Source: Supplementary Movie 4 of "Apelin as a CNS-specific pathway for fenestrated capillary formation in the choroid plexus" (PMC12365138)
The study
The authors use mutants, fluorescent reporter lines and live imaging in zebrafish larvae to test what signalling by the peptide Apelin does in the development of brain blood vessels, and which cells make Apelin.

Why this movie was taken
To follow cells that express the apelin gene (apln) and ask what kind of cell they become. The larva carries two reporters: apln:Venus-PEST, a short-lived yellow fluorescent protein made where the apln promoter is active, and pdgfrb:EGFP, used here as a marker of pericytes or perivascular fibroblasts. Yellow is most likely Venus and cyan most likely EGFP; the movie legend does not state the colours. No mutation or treatment is mentioned. Single panel, confocal time-lapse of the brain, from 85 to about 104 hours post fertilization (the main text says 105). The printed clock starts at 0 and ends at 18:24:27; 14 frames, on average about 85 min apart. Scale bar 40 µm. Vessels are not separately labelled.

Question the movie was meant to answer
Where is each reporter seen, do the two signals share any locations, and does either change over time?

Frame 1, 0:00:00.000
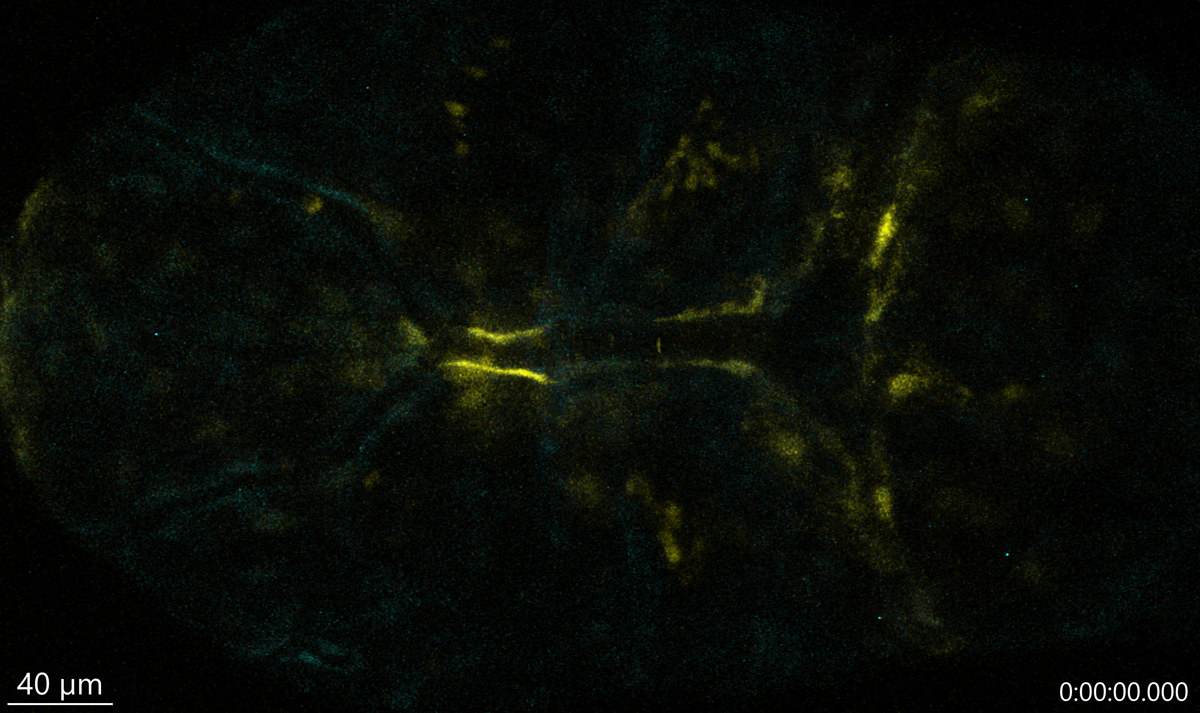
The larval brain at about 85 hours is building its vessel network while mural cells and perivascular fibroblasts settle along it. In vascular development generally, Apelin is a secreted peptide that signals through Aplnr receptors, often on endothelial cells, to promote migration and sprouting (PMC7567607), so the identity of its producers decides where vessels receive the cue. Venus-PEST is degraded quickly and reports recent apln promoter activity; stable EGFP reports pdgfrb expression and its history. Together they test whether apln-expressing cells are, or become, pdgfrb-positive perivascular cells.

At the start, apln is active in restricted populations. Venus is strongest in thin, elongated strips on both sides of a dark midline channel and in a band just behind the channel's posterior fork, with clustered cells more laterally. The channel has the layout of the dorsal veins in the paper's movie with labelled vessels: forked mesencephalic veins in front, the dorsal longitudinal vein between, and posterior cerebral veins behind, which meet it over the fourth ventricle (PMC2528000). The strips are therefore probably perivascular cells on vein walls, and a bright Venus dash inside the channel may be a passing blood cell.

The pdgfrb reporter is weak but outlines both walls of much of this tree. It also runs through the Venus-rich anterior strips, where Venus masks it. Lateral clusters have comparably bright Venus but no extra EGFP, so spectral bleed-through alone does not explain the overlap; closely stacked neighbours could.

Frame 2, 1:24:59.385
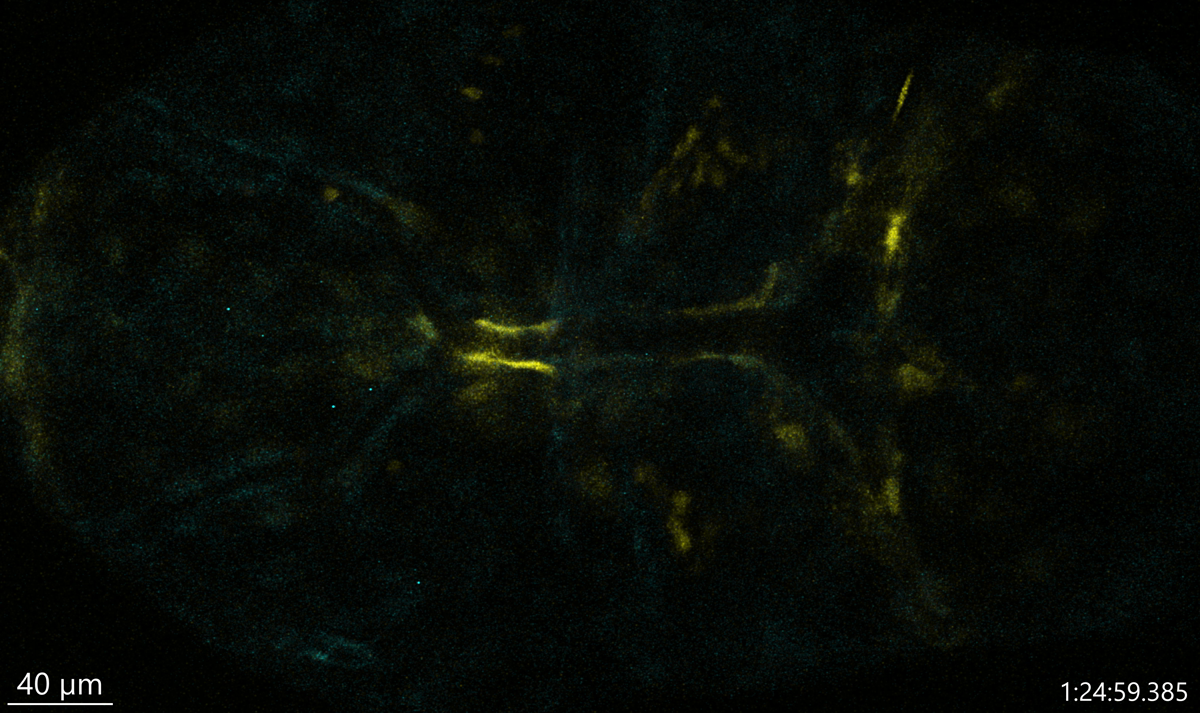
The same cell populations keep the apln promoter active over these 85 minutes. Paired strips beside the anterior midline, the lateral clusters and the band behind the posterior fork all persist, moving together with the head rather than migrating individually. PEST-tagged fluorescent proteins typically have half-lives of about two hours or less, so the loss of only about a tenth of the Venus in the anterior strips probably means that synthesis continues there.

Both posterior midline strips have dimmed by about a third, more than the anterior strips. Their apln transcription may be falling, but a slight focus shift could do the same, so one interval cannot settle it. A thin, very bright Venus streak now appears at one lateral end of the crossing band. It resembles the dash seen in the midline channel at the start, so it may be a cell passing through rather than one newly switching on apln.

Where one posterior strip bends laterally, weak Venus and pdgfrb:EGFP still meet in a mixed signal. This is a good candidate for double-positive cells, although tightly apposed neighbours remain possible. Elsewhere EGFP is still faint and essentially unchanged.

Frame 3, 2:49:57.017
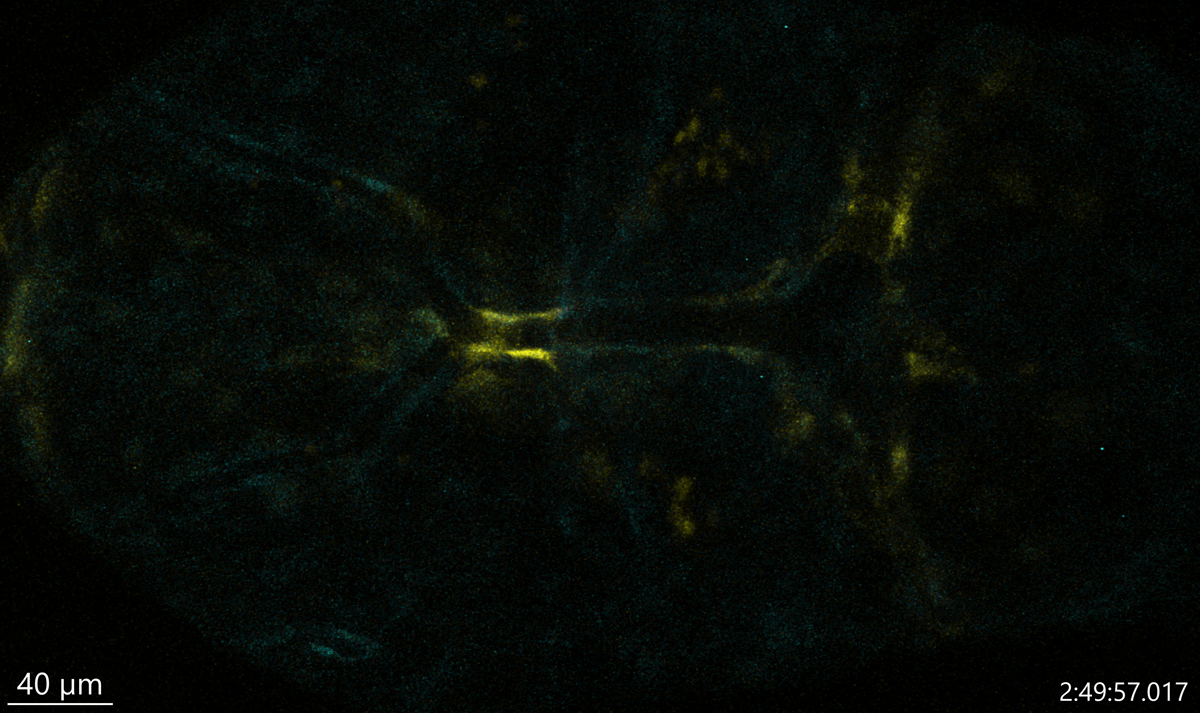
The posterior midline strips continue to lose Venus while one anterior strip stays within about a tenth of its starting level, so apln activity now differs more clearly between these populations. The other anterior strip is also dimming, by about a quarter since the start, so the pair is no longer equal. A second decline over nearly three hours makes waning transcription more plausible, since PEST-tagged Venus already made would fade on this timescale. The strips have also shifted slightly, and the bright patch in the crossing band is dimmer and more diffuse, so a change of focal plane may contribute.

As Venus fades, pdgfrb:EGFP accounts for more of the signal along one posterior strip, without itself clearly brightening. That could mean apln-expressing cells are pdgfrb-positive and downregulating apln, or that adjacent EGFP cells are being unmasked. The opposite posterior strip has lost more than half its Venus and still shows almost no EGFP line. A mixed signal is also clearer just ahead of the anterior strips, where Venus dominated before.

Faint Venus traces an arc from one posterior strip to the crossing band, suggesting both follow one continuous vessel wall. The bright lateral streak has vanished while its neighbours remain, as expected for a cell or particle passing through.

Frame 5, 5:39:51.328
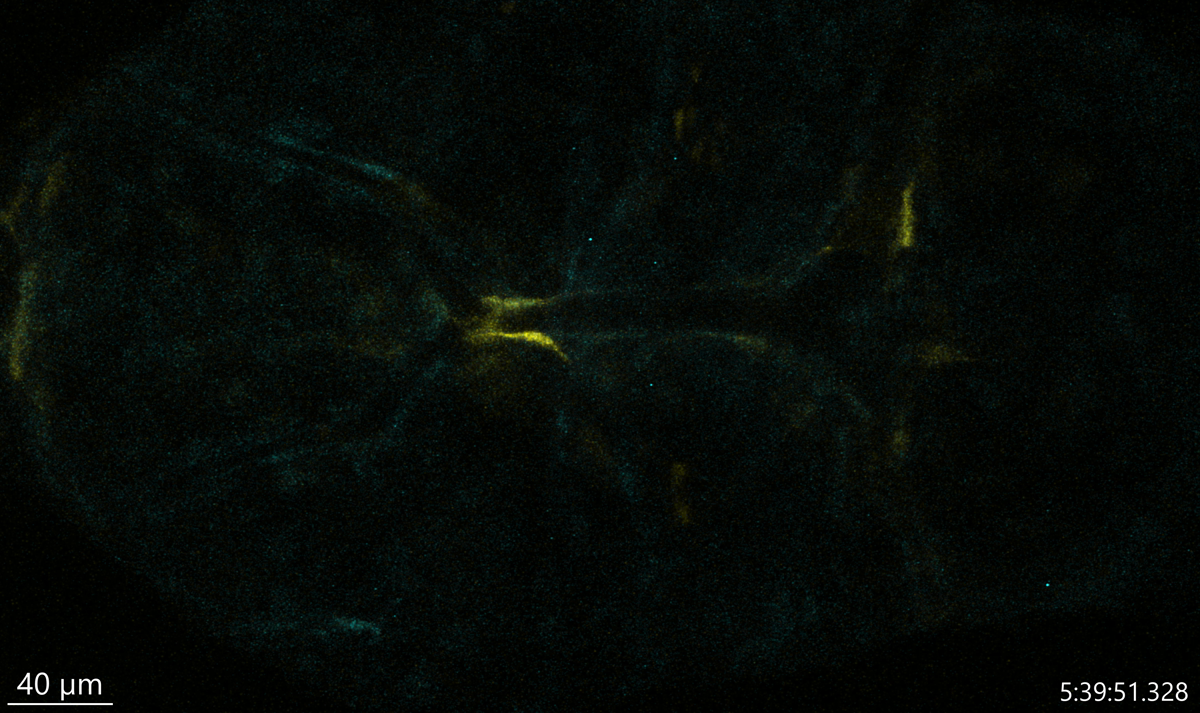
Apln reporter activity is narrowing to fewer cells. Venus declines steadily in the lateral clusters, the posterior midline strips and much of the crossing band, yet stays strong in one anterior midline strip and in one slender cell of the band, which now stands out sharply. With PEST-driven turnover, falling apln transcription would fit. The whole brain is probably also drifting through the focal plane, so some cells may simply have left it, and bleaching of Venus could add to the loss.

The brighter anterior strip has progressively bent and lengthened at its posterior end, away from the midline and toward a faint pdgfrb:EGFP tract. This could be a perivascular-like cell extending along a branch, or tilted tissue coming into view.

Its partner has dimmed and now gives a more mixed signal, making it a second candidate for Venus–EGFP overlap. EGFP itself rises little there, so this does not yet show a fate change. Laterally, EGFP persists along the posterior arcs where Venus has faded.

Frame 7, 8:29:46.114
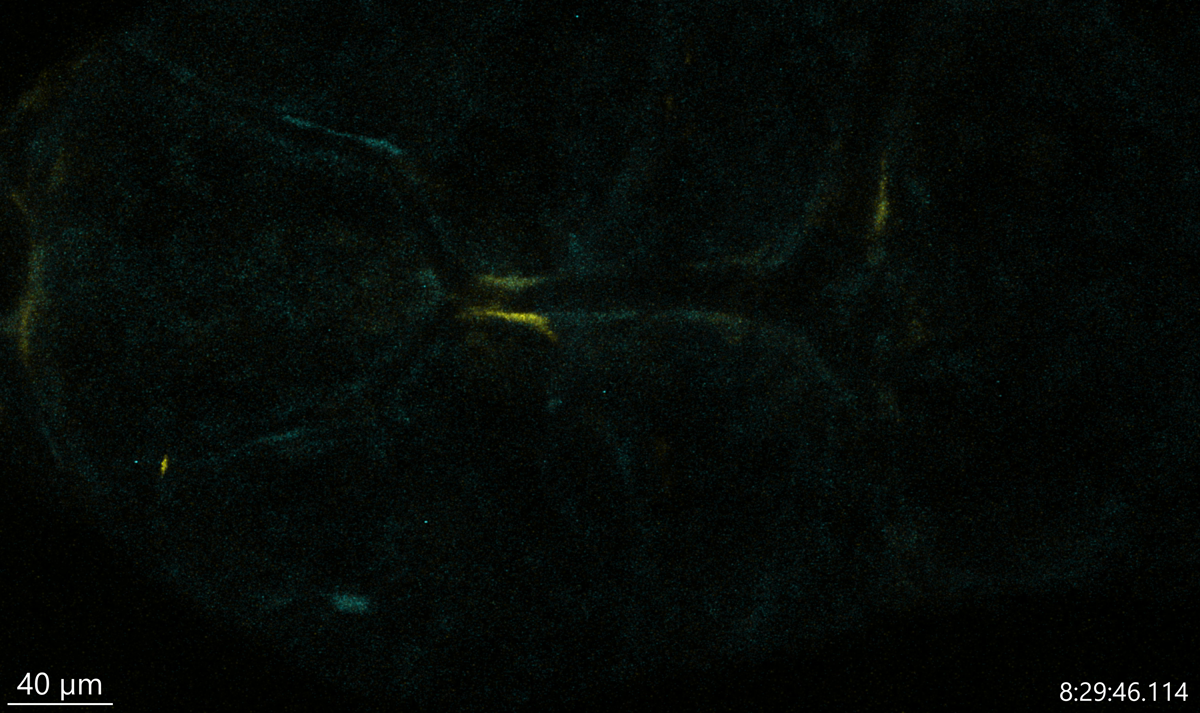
Venus keeps fading across most of the brain while pdgfrb:EGFP persists, so the reporters are separating in time as well as in place. The lateral clusters have almost lost Venus, and the slender cell in the crossing band is thinner and dimmer. One posterior midline strip is now mainly an EGFP line, with mixed signal left near its bend. The opposite posterior strip, which began with Venus and almost no EGFP, now shows a faint EGFP line. This order, Venus falling first and EGFP gradually emerging, is what apln-expressing cells becoming pdgfrb-positive would produce, but neighbouring cells or focal drift remain possible.

The anterior midline pair still holds Venus, so apln is probably still transcribed there, though one strip keeps about 60% of its starting signal and its partner about 40%. The bent strip has not grown further, which makes the cell extension suggested earlier less likely than tissue tilt.

EGFP in one anterior diverging tract has sharpened into a thin line, and a lateral EGFP cell looks more compact. Perivascular cells may be flattening or reshaping, or simply coming into focus. A tiny, very bright Venus speck beside the opposite tract is new and resembles the earlier passing streaks.

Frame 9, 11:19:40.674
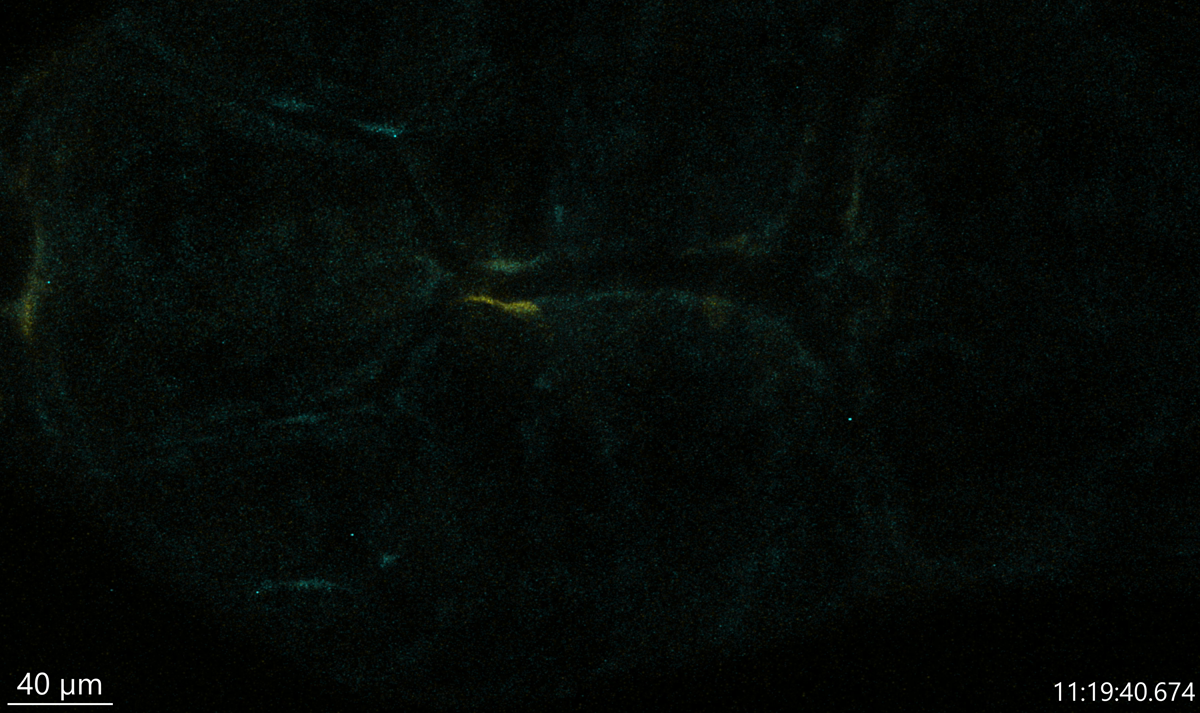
Apln activity keeps contracting, now to a few holdouts: one anterior midline strip and the front margin of the brain still hold clear Venus. More than eleven hours in, PEST-tagged Venus there almost certainly reflects continued transcription. The slender cell in the crossing band faded progressively to a weak, mixed signal, consistent with its promoter shutting down, though focal drift and bleaching remain possible. The partner anterior strip also looks more mixed as its Venus falls, without a clear rise in EGFP, so it remains a candidate for overlap rather than evidence of conversion.

At the posterior bend, a weak Venus patch now sits mostly beside the continuous pdgfrb:EGFP line, so my earlier best candidate for double-positive cells may instead be two apposed neighbours.

The bent strip's lateral tip has disappeared, further weakening the idea of cell extension. The lateral EGFP cell is elongated again, so its compact shape was probably a focus effect; the isolated Venus speck did not persist.

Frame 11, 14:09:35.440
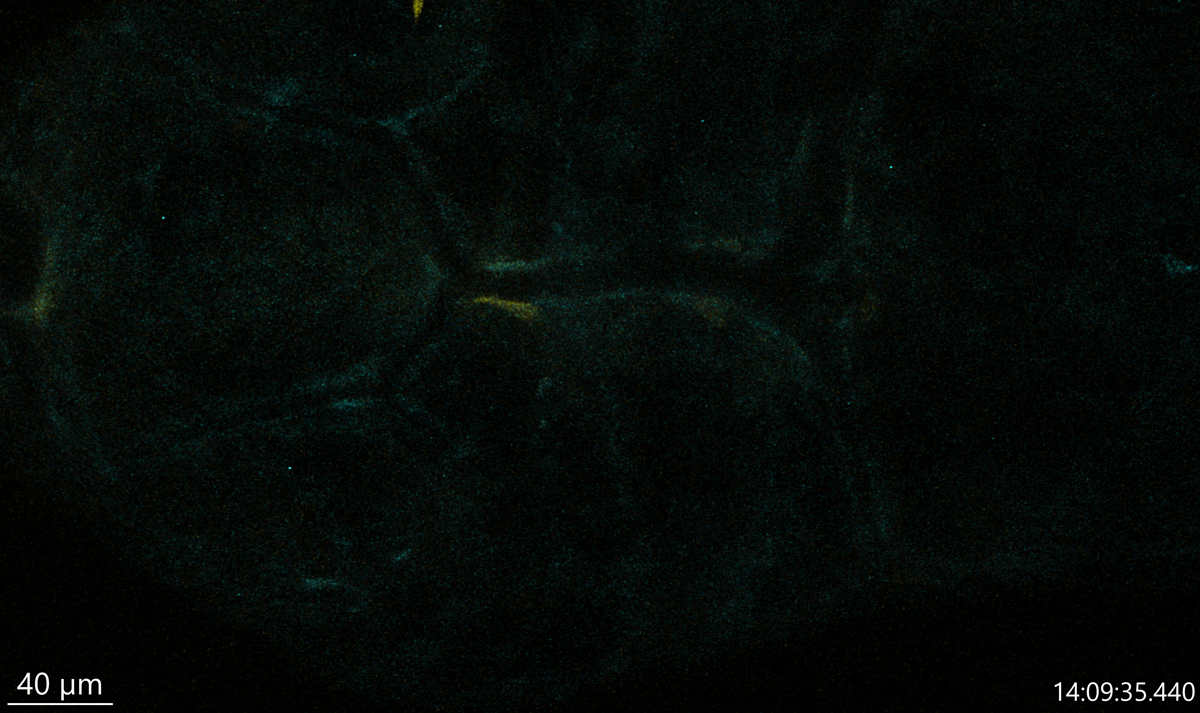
The remaining apln-active cells hold their positions but keep losing their reporter. The brighter anterior midline strip loses about a third of its Venus in this interval, the same proportion as in the previous one, and the front margin of the brain, nearly steady until now, begins to dim. Both fall more slowly than PEST turnover alone would predict, so apln transcription is probably tapering rather than stopped.

The slender cell in the crossing band has lost nearly all its Venus, leaving a faint, mostly EGFP line along the same border. The partner anterior strip likewise looks more EGFP-like, without a clear rise in EGFP. The posterior strip on the partner's side differs: its EGFP line is now clearly stronger than before, although its Venus faded hours ago. Delayed build-up of stable EGFP in former apln cells would fit, but a better-focused or neighbouring pdgfrb cell would too.

The pdgfrb tracts on both sides show their forks more evenly, bordering dark channels that are probably the vein lumens. A strong Venus signal appears abruptly at the lateral edge of the field, more likely a cell passing through than new apln activation.

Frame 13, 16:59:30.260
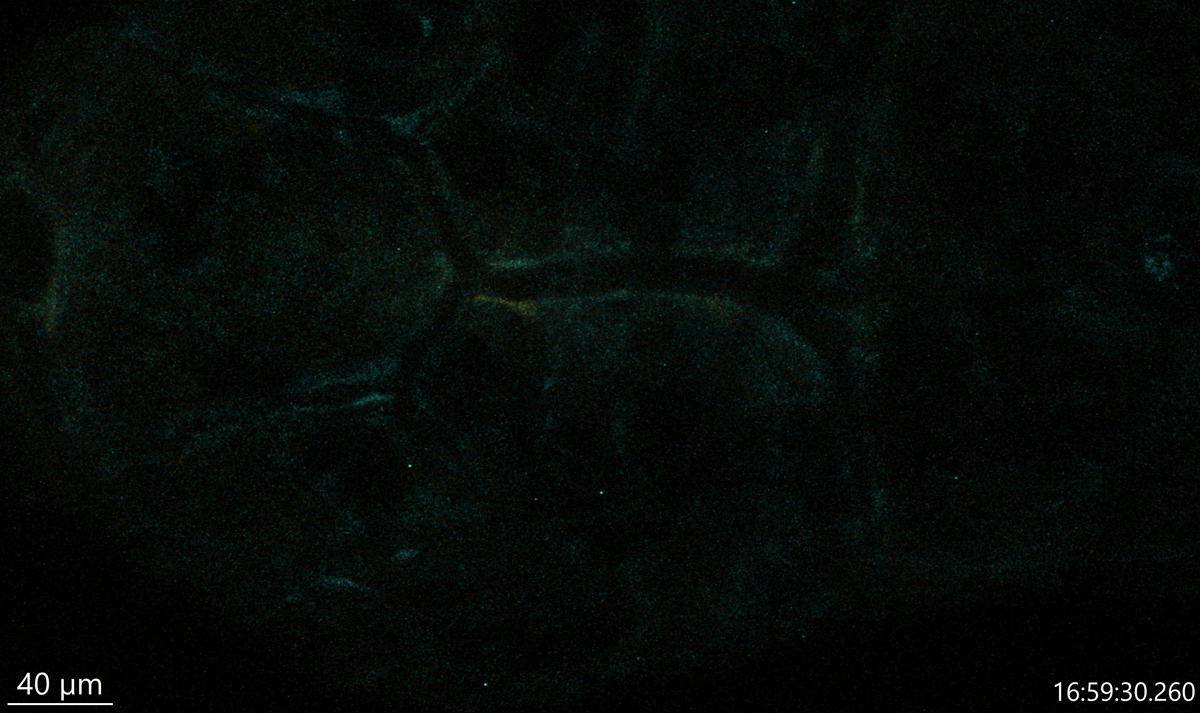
The last strong apln-reporter cells are close to losing their signal. Venus falls by about two fifths in the brighter anterior midline strip and also at the front margin of the brain, leaving a dim trace in each. With PEST-tagged protein, this continuing decline suggests that synthesis no longer keeps pace with turnover, though bleaching or tissue drift could add to it.

Meanwhile pdgfrb:EGFP holds roughly steady, including along the posterior strip where it had strengthened. The partner anterior strip now reads almost entirely as EGFP, and on the opposite side a thin EGFP line still runs up to the remaining Venus strip, with a mixed signal where they meet. Cells with a shared pdgfrb identity losing apln would look like this, but so would adjoining cells in one perivascular layer.

One lateral EGFP tract is sharper, probably through focus. The strong Venus at the lateral edge was gone by the next time point, faster than PEST turnover alone would easily explain, supporting passage through the plane rather than apln activation.

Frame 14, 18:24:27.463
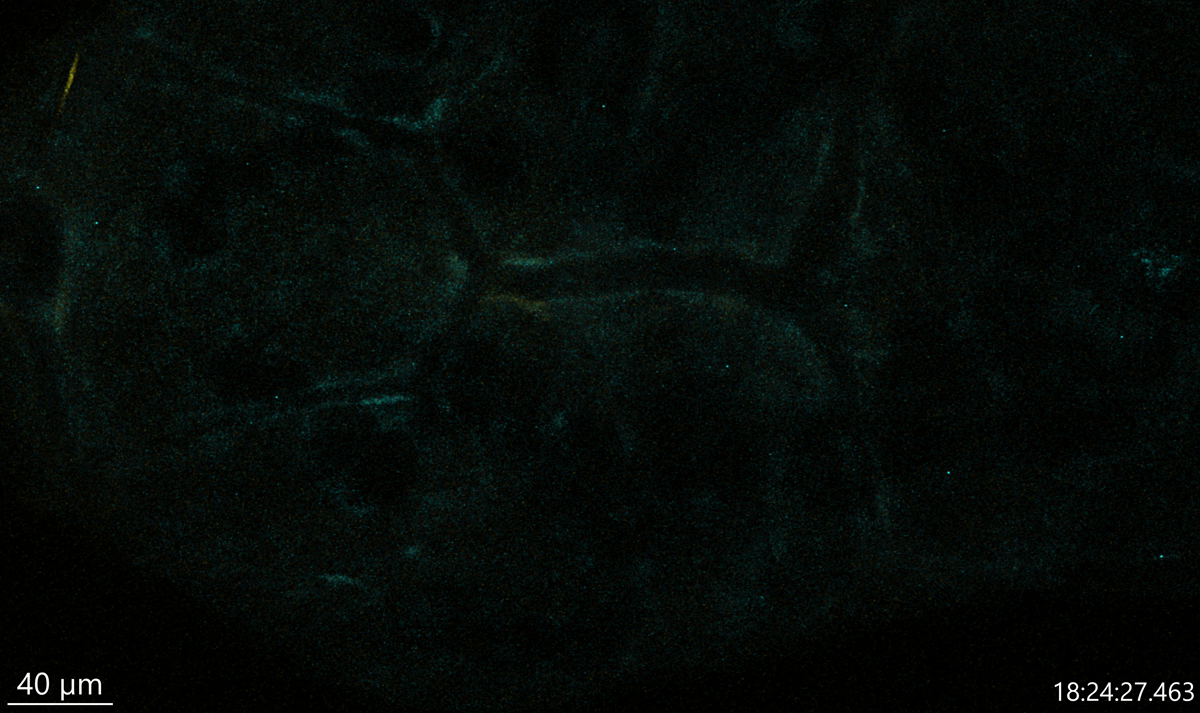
The brain ends the movie with apln reporter activity nearly gone from the midline while pdgfrb:EGFP persists. Venus dims again in the last anterior midline strip and slightly at the front margin, both of which shift slightly backward with the surrounding tissue. The EGFP lines along both walls of the midline channel and its forks keep their pattern.

A slender, strongly Venus-positive streak appears at the anterolateral edge of the head. Similar bright streaks and specks have appeared at unrelated places for one time point each, so this is more likely a passing blood cell or particle than a cell newly switching on apln. It shows that bright signal is still detectable, not that apln has been activated.

Overall, Venus and EGFP overlap or adjoin along the midline vessel walls, where the balance moves toward EGFP mainly because Venus falls. The main exception is one posterior strip, where Venus went first and an EGFP line then emerged. Perivascular cells that recently expressed apln and then silenced it would produce this. Neighbouring cells, bleaching and drift also remain possible, and no single cell could be followed through a switch.

